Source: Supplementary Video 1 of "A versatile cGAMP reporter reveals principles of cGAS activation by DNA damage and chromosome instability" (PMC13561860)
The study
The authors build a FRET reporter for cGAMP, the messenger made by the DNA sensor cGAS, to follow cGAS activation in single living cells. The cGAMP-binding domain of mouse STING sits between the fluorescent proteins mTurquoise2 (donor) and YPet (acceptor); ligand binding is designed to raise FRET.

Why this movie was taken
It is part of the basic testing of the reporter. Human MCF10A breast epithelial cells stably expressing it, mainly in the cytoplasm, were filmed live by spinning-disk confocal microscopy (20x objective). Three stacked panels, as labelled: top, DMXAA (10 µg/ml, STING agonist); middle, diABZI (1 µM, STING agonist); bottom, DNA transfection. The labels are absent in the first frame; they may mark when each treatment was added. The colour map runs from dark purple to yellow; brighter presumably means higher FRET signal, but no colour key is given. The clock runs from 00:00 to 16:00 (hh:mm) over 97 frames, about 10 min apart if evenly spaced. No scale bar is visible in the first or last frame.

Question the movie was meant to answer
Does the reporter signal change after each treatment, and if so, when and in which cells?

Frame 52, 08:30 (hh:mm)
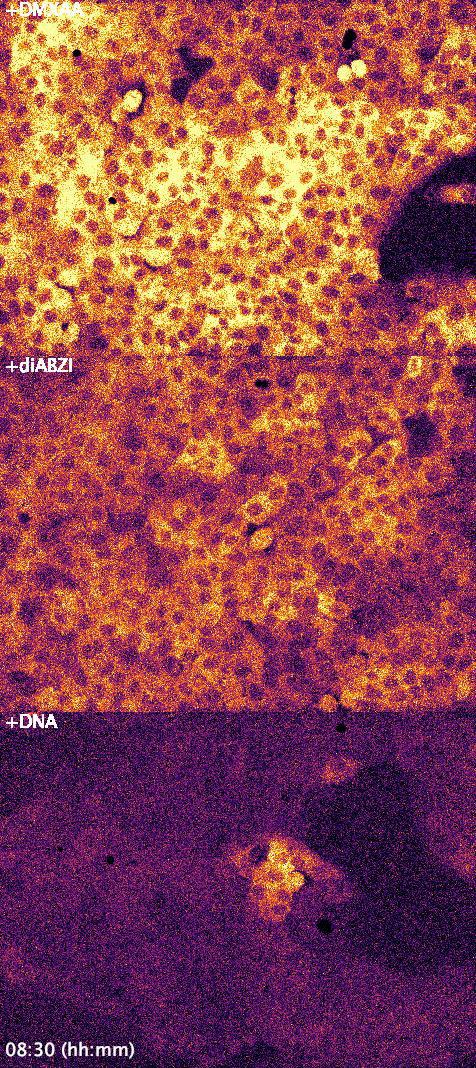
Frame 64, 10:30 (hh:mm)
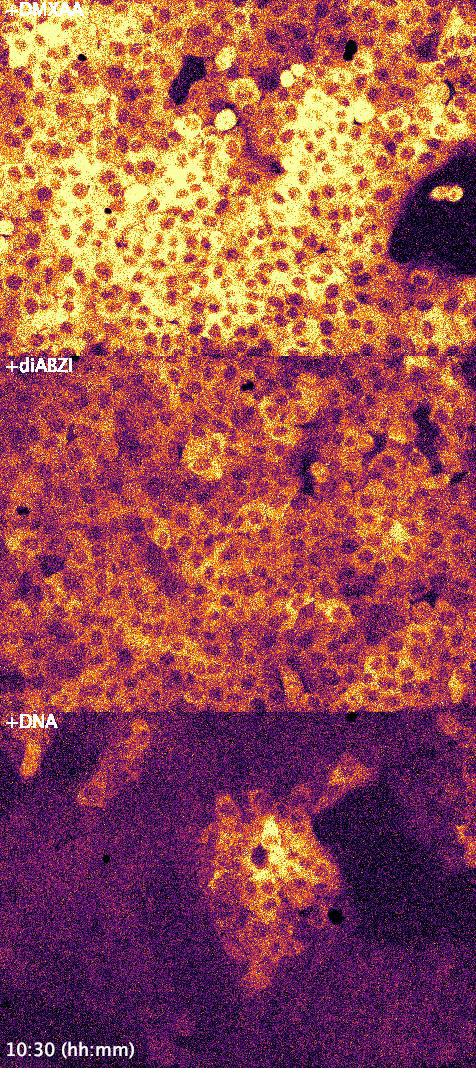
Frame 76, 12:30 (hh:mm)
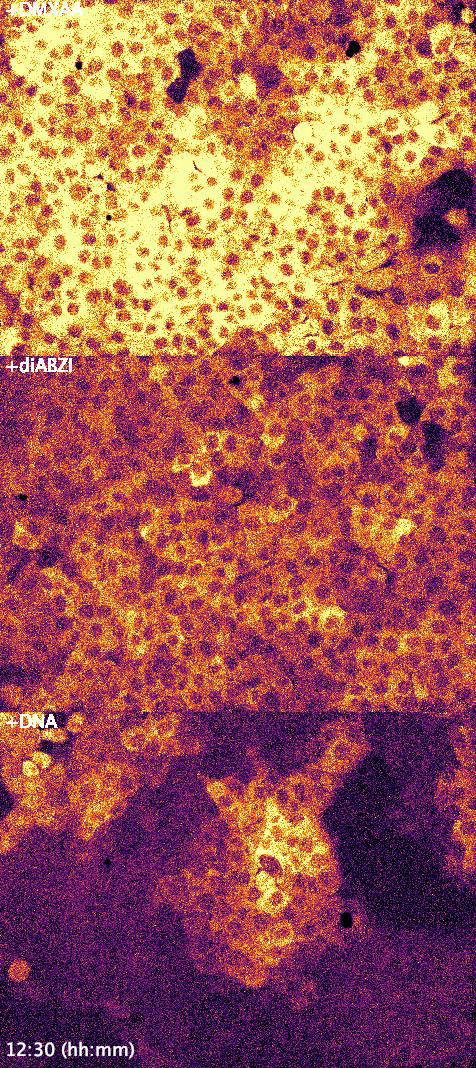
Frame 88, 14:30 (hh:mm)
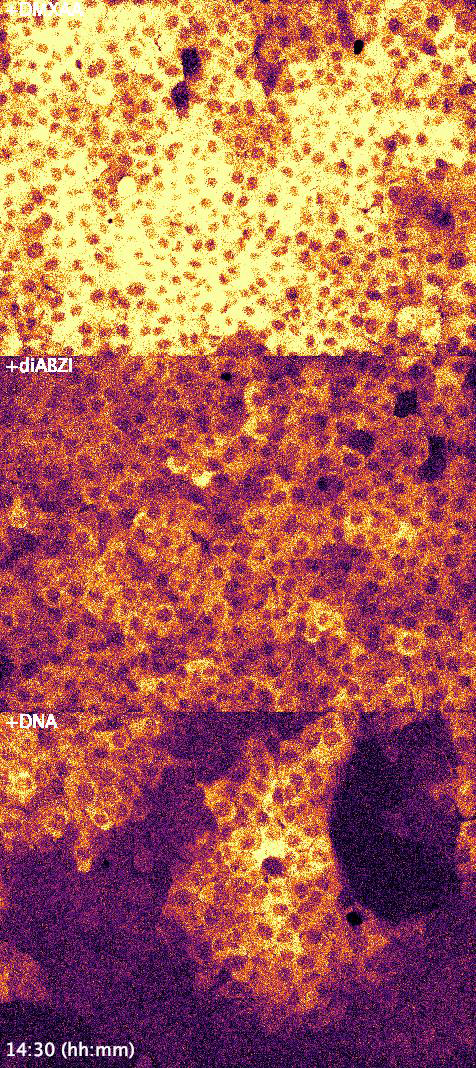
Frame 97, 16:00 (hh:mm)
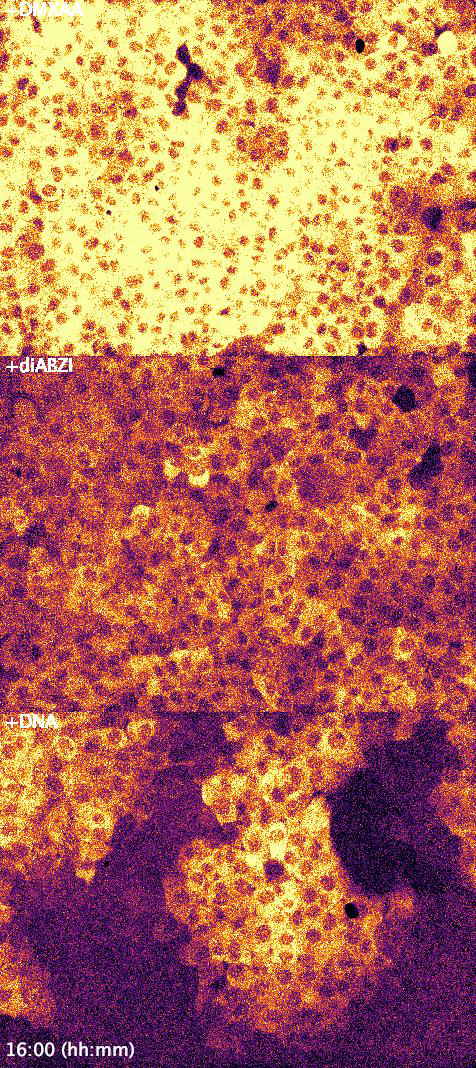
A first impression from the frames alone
Bright edge cells keep brightening beside unlit neighbours for hours, suggesting a coupling barrier. Seen: from about 11:20 to 16:00 the wedge-shaped edge cells of the main group get brighter, yet adjacent cells in the sheet stay near baseline. Over the same period the group gains rows through a graded rim into the intact sheet. The band is flanked by bright territories and narrows only slowly. Established: gap junctions can pass cGAMP, and coupling can differ between neighbouring cells. Inference: if reporter and STING simply soaked up arriving cGAMP, the first unlit row should fill gradually as the edge cell's load rises. A step that steepens suggests low junctional permeability, so the sheet may be divided into coupling compartments, perhaps clonal. The unlit band also argues against spread mainly through shared medium.

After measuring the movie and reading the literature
Alarm signal stalls at one cell edge
In one of one filmed patch of DNA-treated human breast cells, the reporter for the alarm molecule cGAMP stopped advancing on one side, where a lit edge cell kept brightening for over four hours beside a cell area that stayed dark, while four other sides of the patch gained about a cell row; why it stopped was not tested.

The tests that would prove a coupling barrier (dye transfer, connexin staining or loss, a later agonist dose) cannot be run on this video. What follows separates what is seen from what is inferred.

A cell that detects foreign DNA makes cGAMP, which can pass through gap junctions to its neighbours. In the DNA panel one patch spreads to tens of cells. The first reader saw edge cells brighten beside unlit cells on one side and inferred a coupling barrier.

Seen: the pattern is there, in one patch. One wedge-shaped edge cell rises from 158 at frame 71 to 200 at frame 97, while the spot beside it stays at 69-75. Of nine sectors that mostly face cells, one stalls (1.4 px between frames 80 and 97 after motion correction), four advance 19-30 px, one 12 px and three only 6-7 px. Across the whole stalled sector the step is large throughout but grows only from 77 to 92, and the dark band rises slightly late, from 64 to 78. The band has sheet-level baseline signal, above the cell-free gap, and agonists light nearly all the sheet in the sister panels, so cells without reporter are unlikely there, though not excluded.

Inferred: junctions at that edge transfer little, about 45% likely. The support is directional: this edge is brighter than most rims that do advance. The argument from sharpness fails. In a simple chain model, uniform coupling with tight binding also makes steep steps, ending at 0.96 beside 0.12, nearly as sharp as with a barrier, and persistence separated the two only weakly. Dilution with tight binding is therefore a strong rival, about 35%. Clonal compartments have no support here; the reporter line is itself derived from a clone.

Other movies: none of three shows the full pattern. One measured focus in Video 2 stalls nearly all round without rim brightening, which fits dilution at least as well. One irradiated cell in Video 3 stays lit for about 26 h beside near-background surroundings.

The source paper, the nearest work opened, already reports gap-junction spread, stagnation, variability and block by carbenoxolone, and suggests uneven gap-junction formation. Its figure images could not be opened. What remains new is a single direction-dependent stall.

One lead is left. A gap in the sheet closed near this spot hours earlier, and the stalled border tracks back roughly to its blind end. A fresh seam might lack junctions. But signal crossed other parts of that seam, the western rim is not on it, and tracking is rough, so this stays a 15% idea.

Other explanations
1. Uniform coupling, tight binding and dilution (about 35%). For: model steps; the authors propose dilution; Video 2 stalls nearly all round. Against: in this patch dimmer rims still advance elsewhere.
2. Wedge cell makes its own cGAMP or has more reporter (about 10%). For: it is at times brighter than cells behind it (by eye). Against: a coupled neighbour should still fill. Untested.
3. Band cells cannot report (about 5%). For: this field got no later agonist; the Methods say low-expressing cells give inaccurate FRET. Against: band baseline equals the sheet and exceeds the gap; sister agonist panels light nearly all of the sheet by eye, with variable strength.
4. Focus, thickness or overlap (about 5%). For: single-plane display, not a verified per-cell ratio; not measured. Against: nuclei look sharp by eye throughout.
Medium spread as the main route is disfavoured by the near-baseline band and the paper's carbenoxolone result.

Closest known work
Nearest: PMC13561860 (opened, source). Same: cells, reporter, gap-junction spread, stagnation, variability and the idea of uneven gap-junction formation. Left as new: one patch whose advance differs by direction, with one edge cell brightening beside an unlit neighbour.
PMC6989113 (opened in passages): connexin-dependent cGAMP transfer from epithelial-type cells to macrophages, carbenoxolone and connexin knockdown; cites Ablasser 2013 for bystander spread. Differs: endpoint co-cultures, no fronts.
PMC12913269 (opened in passages): connexin 43 leaves the membrane at keratinocyte wound edges and junctions reform on closure. Relevant to the seam idea; no cGAMP.
PMC4173286 and PMC13594856 (abstracts only): astrocyte coupling anisotropy model; cGAMP routing framework.
Six searches found no live cGAMP front stalled at one edge; openly licensed papers only.

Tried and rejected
Glare: not the source of the band signal. Clipping: minor. Tissue motion: corrected by optical flow. Band without reporter: unlikely, not excluded. 'A sharp step means a barrier': rejected by the model, which also failed to separate barrier from tight binding clearly. First backtracking attempt gave no output, rerun in checks. Broad W/NW sector inside level rose 127 to 156 (frames 71-95) while S/SE was flat at about 130-136 from frame 75, but W/NW outside 26-40 px also went 69 to 73. Not run: nuclear segmentation, focus measurement, the other Video 2 foci.

